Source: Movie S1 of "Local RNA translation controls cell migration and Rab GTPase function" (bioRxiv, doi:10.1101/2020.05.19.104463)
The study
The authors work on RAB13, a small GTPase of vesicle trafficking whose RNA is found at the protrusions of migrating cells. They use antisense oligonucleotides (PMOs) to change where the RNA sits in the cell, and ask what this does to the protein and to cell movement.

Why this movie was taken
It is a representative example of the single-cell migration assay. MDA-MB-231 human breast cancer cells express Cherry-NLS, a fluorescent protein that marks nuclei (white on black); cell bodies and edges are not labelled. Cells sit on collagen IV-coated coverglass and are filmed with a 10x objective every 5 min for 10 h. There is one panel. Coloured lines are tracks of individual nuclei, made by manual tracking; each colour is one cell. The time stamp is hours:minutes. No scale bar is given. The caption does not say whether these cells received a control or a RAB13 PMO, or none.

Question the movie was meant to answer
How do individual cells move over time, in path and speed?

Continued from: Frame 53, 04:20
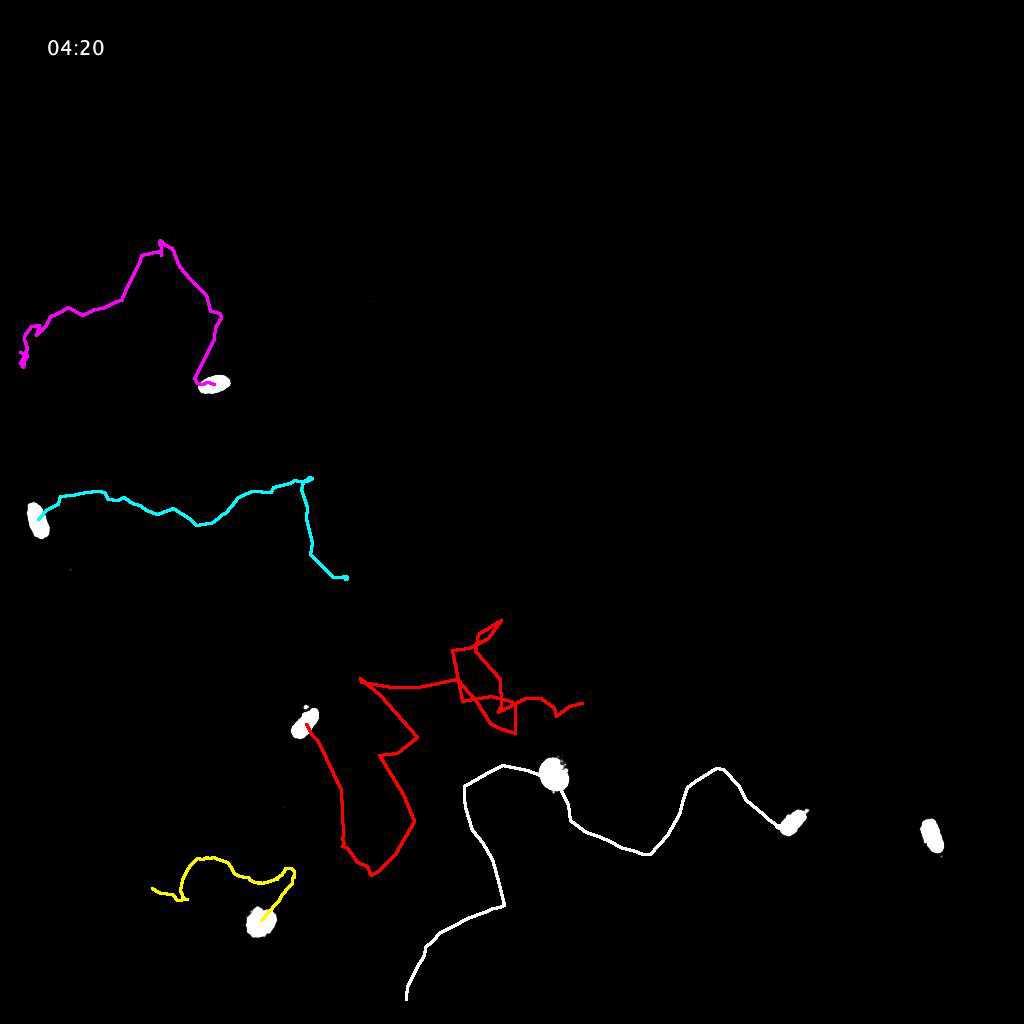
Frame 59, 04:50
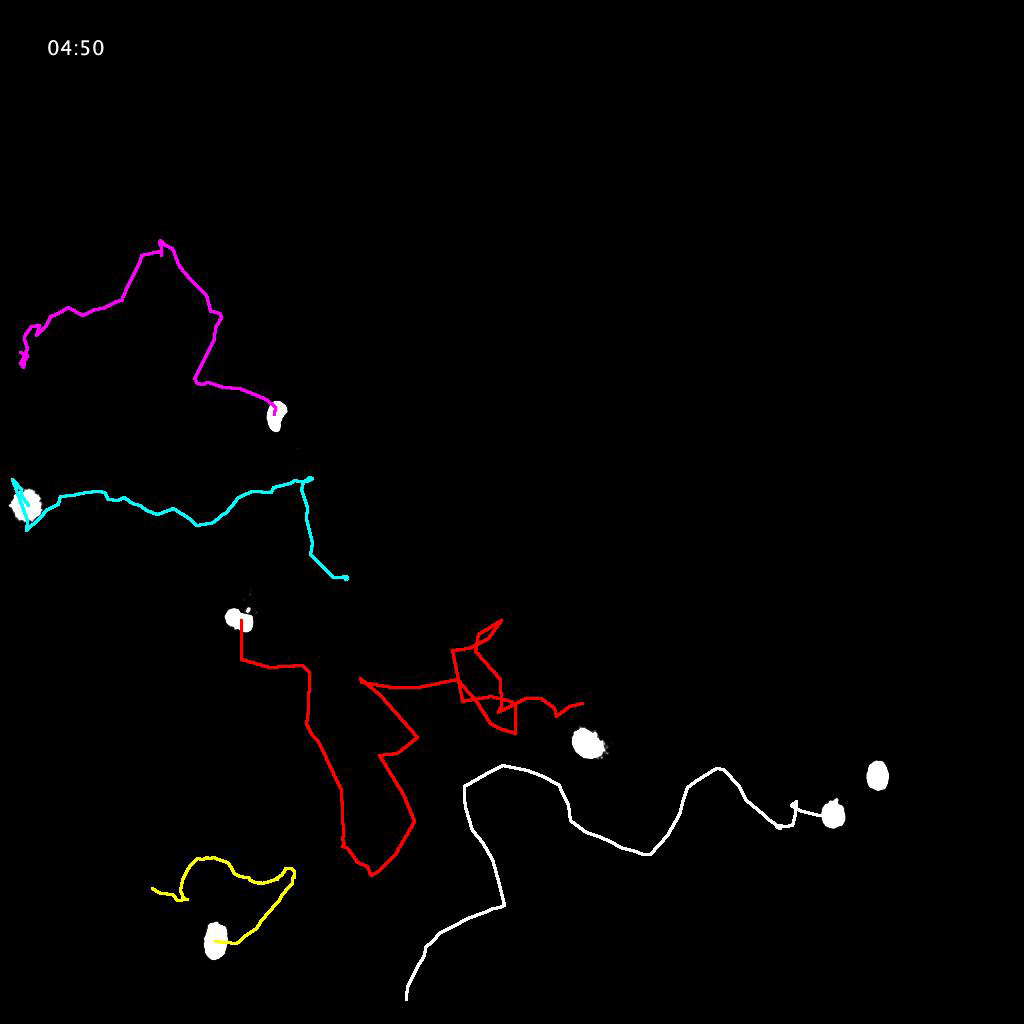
The central cell now moves as a staircase, which fits successive new protrusions taking over. It runs upward about two nuclear lengths until 04:30, turns left at 04:35, and turns upward again at 04:45-04:50. Its nucleus becomes notched and bilobed at the first turn. The small Cherry-NLS bodies stay on its upper side throughout, so they did not foretell the leftward leg.

The far-left cell runs rightward about two nuclear lengths, then slows. Its nucleus starts along the path and ends crosswise, supporting delayed nuclear realignment. The lower-left cell's nucleus likewise elongates crosswise as it turns left and speeds up.

The bottom cell hooks upward, then runs right toward an untracked cell coming the other way. That cell swings upward at 04:40-04:45, while the nuclei are still about three lengths apart, and they end about two lengths apart. It turns aside rather than back, and whether their unseen edges had touched is unknown. The other untracked cell leaves the old track, weakening my matrix-following suggestion.

At the left edge, the middle-left track jumps upward at 04:35 and turns back with a round signal over 40% larger in area. This fits mitotic rounding, with Cherry-NLS released into the whole cell, though nuclear spreading or a swap of cells at the edge is possible.

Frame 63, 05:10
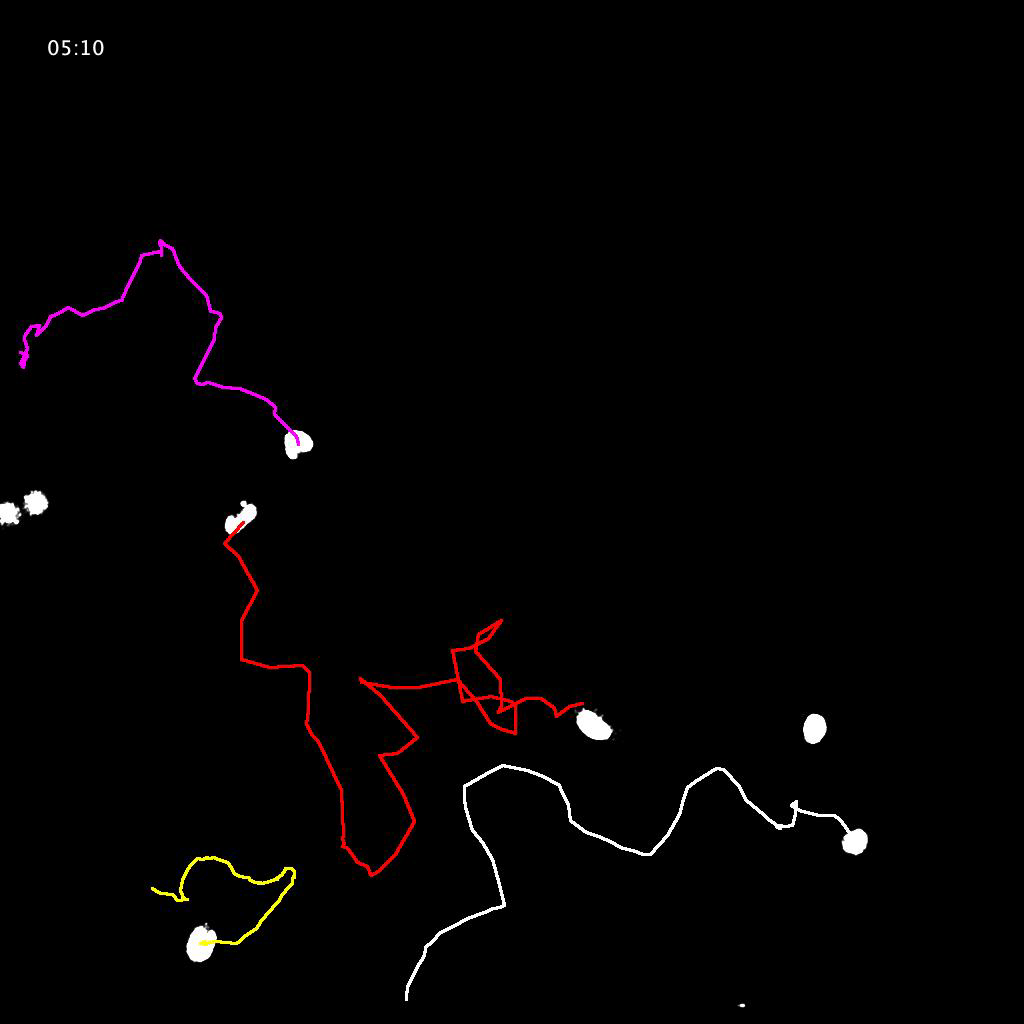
The middle-left cell appears to divide, so mitotic rounding explains its large round signal better than nuclear spreading. The disc stays almost in place until 05:05, then gives way by 05:10 to two smaller, similar, rough-edged bodies on either side of its last position. Cherry-NLS disperses through the cytoplasm when the nuclear envelope breaks down, so it would have filled the rounded cell before being shared between the daughters. A second cell entering at the edge is possible but fits that symmetry less well. The track ends here.

The bottom cell and its untracked neighbour now separate: the neighbour continues upward, then left, while the bottom cell lingers before turning down and right. Their gap doubles to about four nuclear lengths. This fits contact repulsion, but no contact is visible and the neighbour had already begun its turn at a distance.

The central cell zigzags upward over three nuclear lengths, its nucleus still bilobed, again suggesting alternating protrusions. The far-left cell runs about one length toward it, then slows as its nucleus becomes lobed.

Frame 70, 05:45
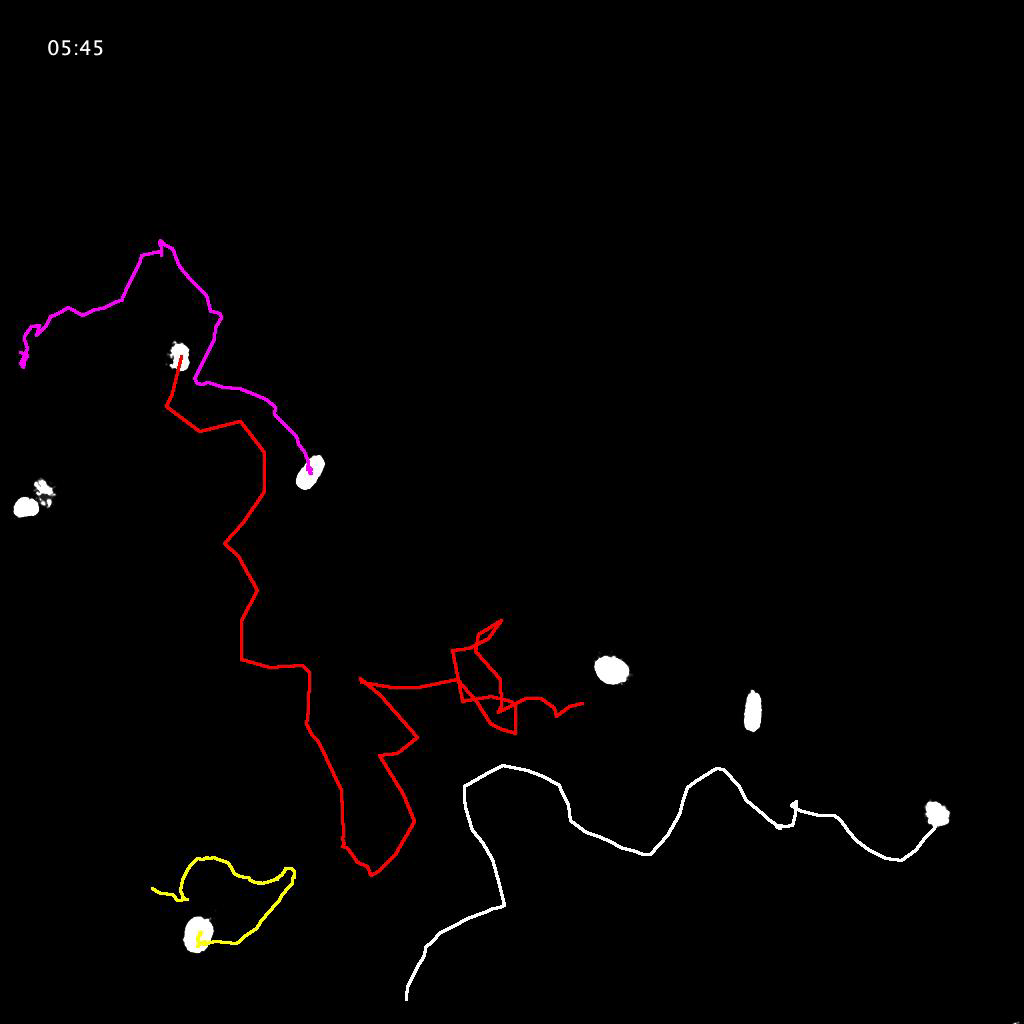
The central cell passes close by the far-left cell and then leaves, another encounter that fits contact repulsion without proving it. It runs upward until 05:20, when the nuclei lie about one and a half nuclear lengths apart, then swings left and finally upward again. Because it passes its neighbour rather than recoiling at once, and has long zigzagged alone, spontaneous repolarisation remains plausible. The far-left cell was already slowing; it now barely creeps, its nucleus changing from lobed to elongated.

The divided pair stays side by side. One body is smooth and compact by 05:45, consistent with Cherry-NLS re-imported into a re-formed nucleus. The other looks broken into pieces in this last frame, but faint Cherry-NLS joins them, so it is more probably one dim nucleus lying partly below the display's cutoff than one falling apart; early death is not shown.

The bottom cell makes a smooth arc, then slows as its nucleus becomes smaller and rough-edged; the cause is unclear. Its untracked neighbour runs left with its nucleus narrowing crosswise, then turns slowly upward along that axis. The lower-left cell remains nearly stalled.

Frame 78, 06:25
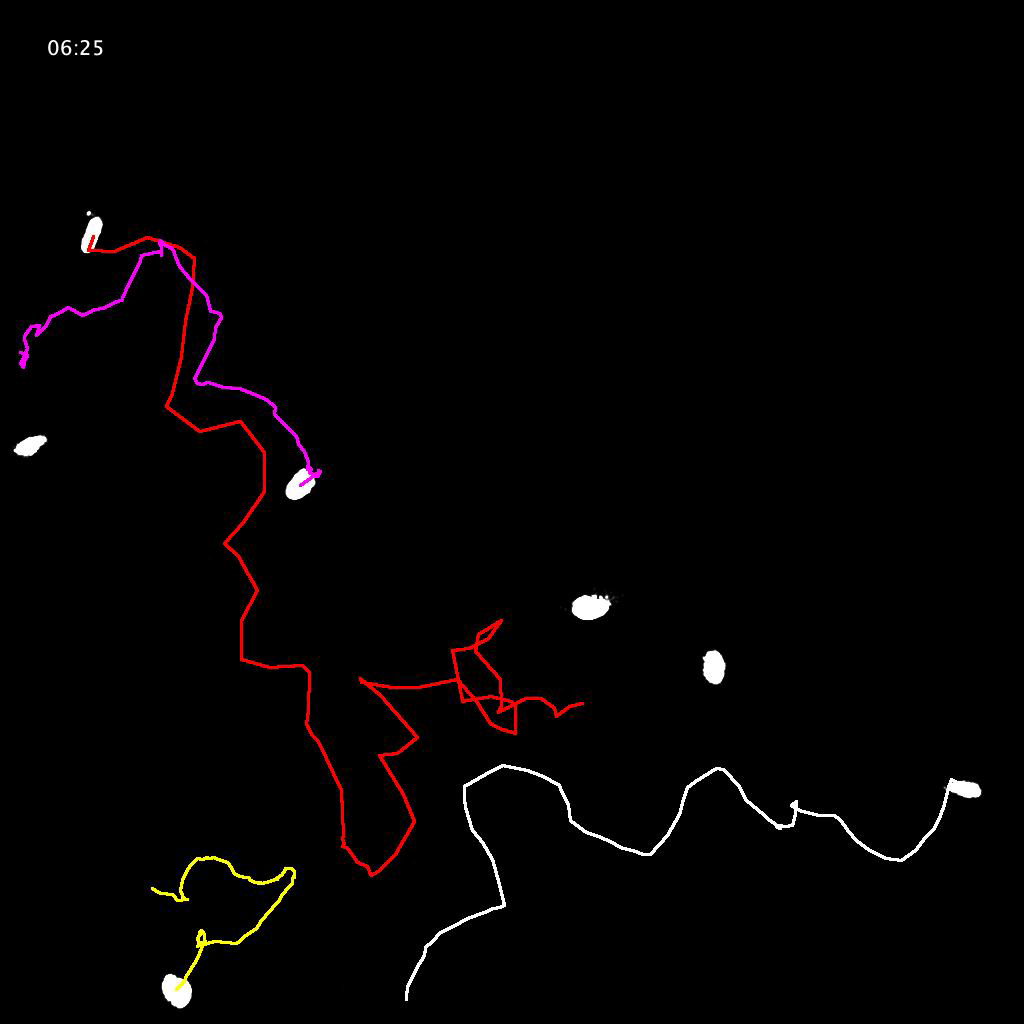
The central cell runs more persistently, with two nearly straight legs joined by one turn: upward about three nuclear lengths until 06:00, then left another three by 06:20. It then slows and turns up, its compact nucleus elongating along the new direction. A small Cherry-NLS body again lies on the upper side. The leftward leg crosses the far-left cell's old path without following it, so deposited matrix is unlikely to be guiding it.

At the left edge, the paired bodies close up into one bilobed body by 06:00, with about the two areas combined, then a single small oval. The division reading survives this: the sisters have probably come together, and one then overlaps the other or slips beyond the field edge, though a single cell with a lobed nucleus is not excluded.

The lower-left cell ends its stall with a tiny loop, then speeds downward over one nuclear length, again repolarising before running. The bottom cell slows and turns right, its nucleus elongating along that path and its edges smoothing, which argues against early death. The far-left cell barely moves, creeping right, then back down-left.

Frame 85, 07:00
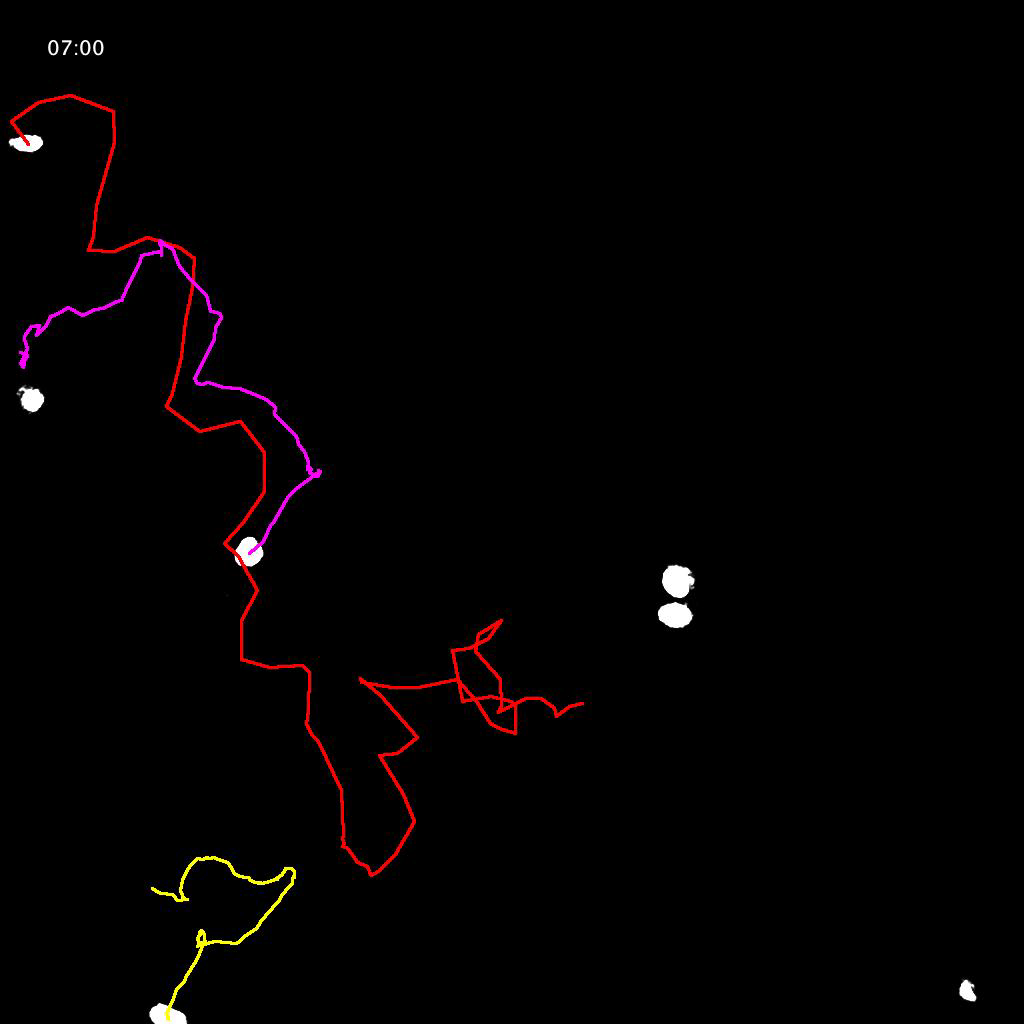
Two untracked cells in the centre-right meet and stay together, which weakens contact repulsion as a general explanation for the earlier partings. Each moves about two nuclear lengths toward the other, and by 06:50 their nuclei touch. Ten minutes later they are still side by side, with one nucleus rounded and the other flattened along the shared boundary, possibly by crowding. With edges unlabelled, whether the cells adhere or overlap is unknown, and repulsion could still come later.

The central cell runs upward over three nuclear lengths, arcs left to the field edge by 06:55, then turns sharply back, again probably through a new front. The far-left cell ends its long stall with a run of about two lengths down-left, fastest after 06:40. Its nucleus was already elongated along that line, so shape and polarity agreed beforehand.

The bottom cell leaves at the right and its track ends, while the lower-left cell reaches the bottom edge. The field again cuts runs short.

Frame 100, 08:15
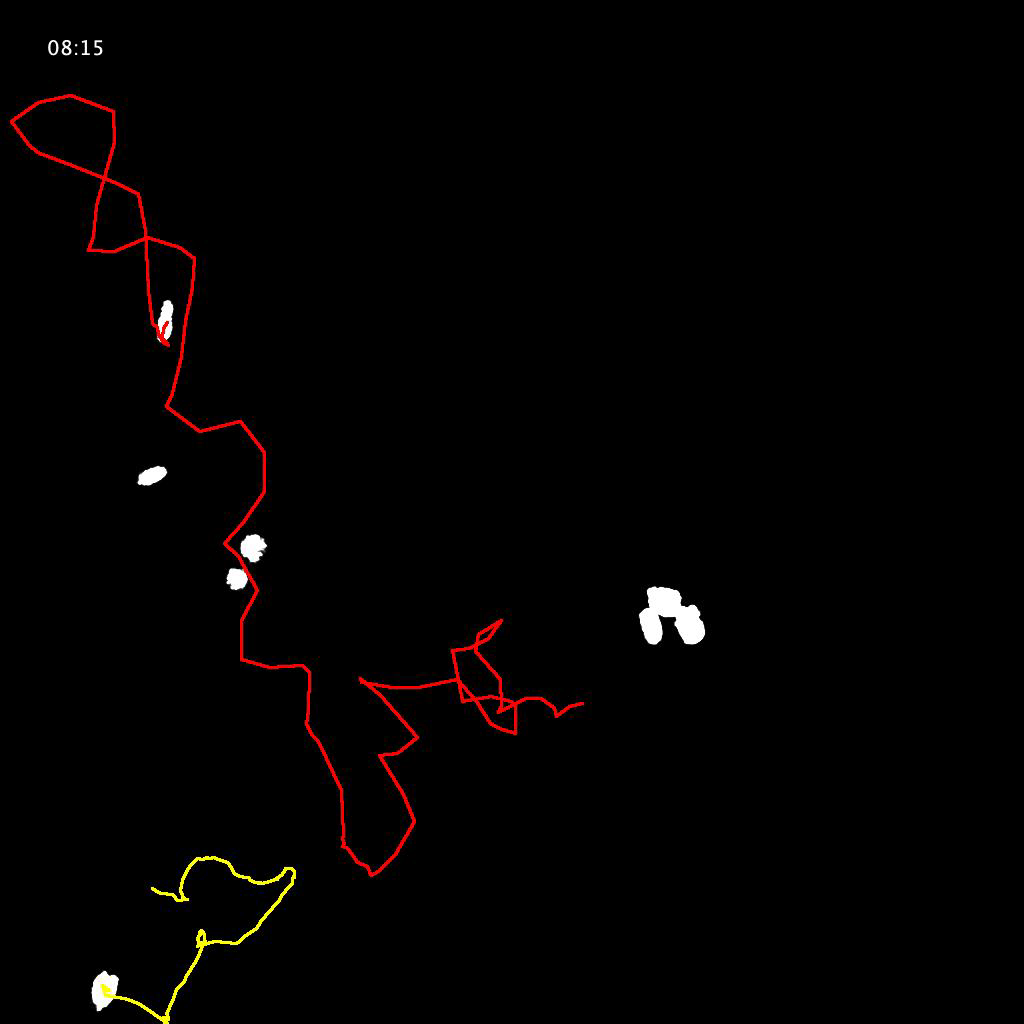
Two cells now appear to divide. In the centre-right pair, one cell rounds up: its Cherry-NLS signal becomes a smooth disc about one and a half times its former area, nearly in place from about 07:30 to 08:00, as expected when the nuclear envelope opens and the marker fills a rounded mitotic cell. By 08:10 two bodies replace it, probably daughters beside the neighbour. That neighbour retreats to over two nuclear lengths by 07:40, then returns by 07:55, so any repulsion was brief.

The far-left cell also becomes a larger, round disc from about 07:20, stays almost still until 08:00, and by 08:10 is two smaller bodies; its track ends. Stalling here therefore probably reflects mitotic rounding with loss of adhesion rather than repolarisation.

At the left edge, one body swells and separates by 07:30 into two dim bodies. These are probably the earlier sisters uncrossing, since no lasting disc precedes the split and a second division so soon is implausible, though another cell dividing is possible. One leaves; the other runs about three lengths down-right.

The central cell runs about seven nuclear lengths down-right, crossing its own trail without following it, then stalls from about 07:35 near one of those bodies. The lower-left cell reverses up-left after pausing at the edge.

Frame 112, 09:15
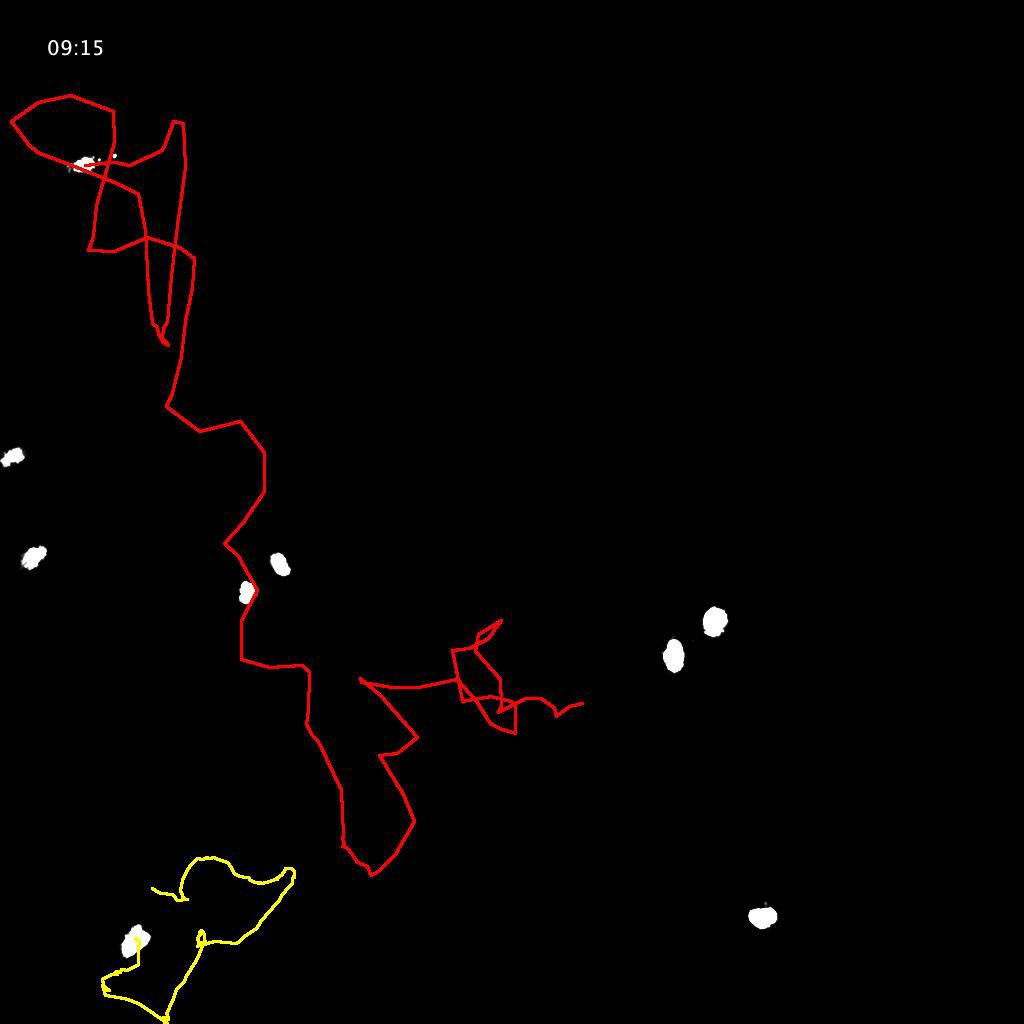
The presumed divisions are finishing, which supports those readings. The far-left cell's daughters first adjoin; the ragged one then becomes smaller and smoother, as expected when Cherry-NLS is re-imported into a re-formed nucleus. By 09:15 both are oval, about one and a half nuclear lengths apart. In the centre-right trio, two cells round up side by side, swing around each other by 08:55 and separate by 09:15, probably daughters re-spreading. The third, probably the neighbour, runs away about nine nuclear lengths, including about two and a half in the 5 min from 08:45. This again allows contact repulsion, though it had lingered there for long.

The left-edge cell runs down to within about three nuclear lengths of the far-left daughters, then curves away left.

The central cell ends its stall with a run of about six nuclear lengths upward by 08:35, then turns sharply back and left, slowing after 08:55. Its narrow nucleus sets off along the path, shortens and broadens near the turn, then re-elongates along the new path by 08:50, so nuclear axis follows heading here after a brief loss of alignment. Small Cherry-NLS bodies now trail it, so they do not predict heading.

The lower-left cell barely moves until 08:55, then creeps up-right.

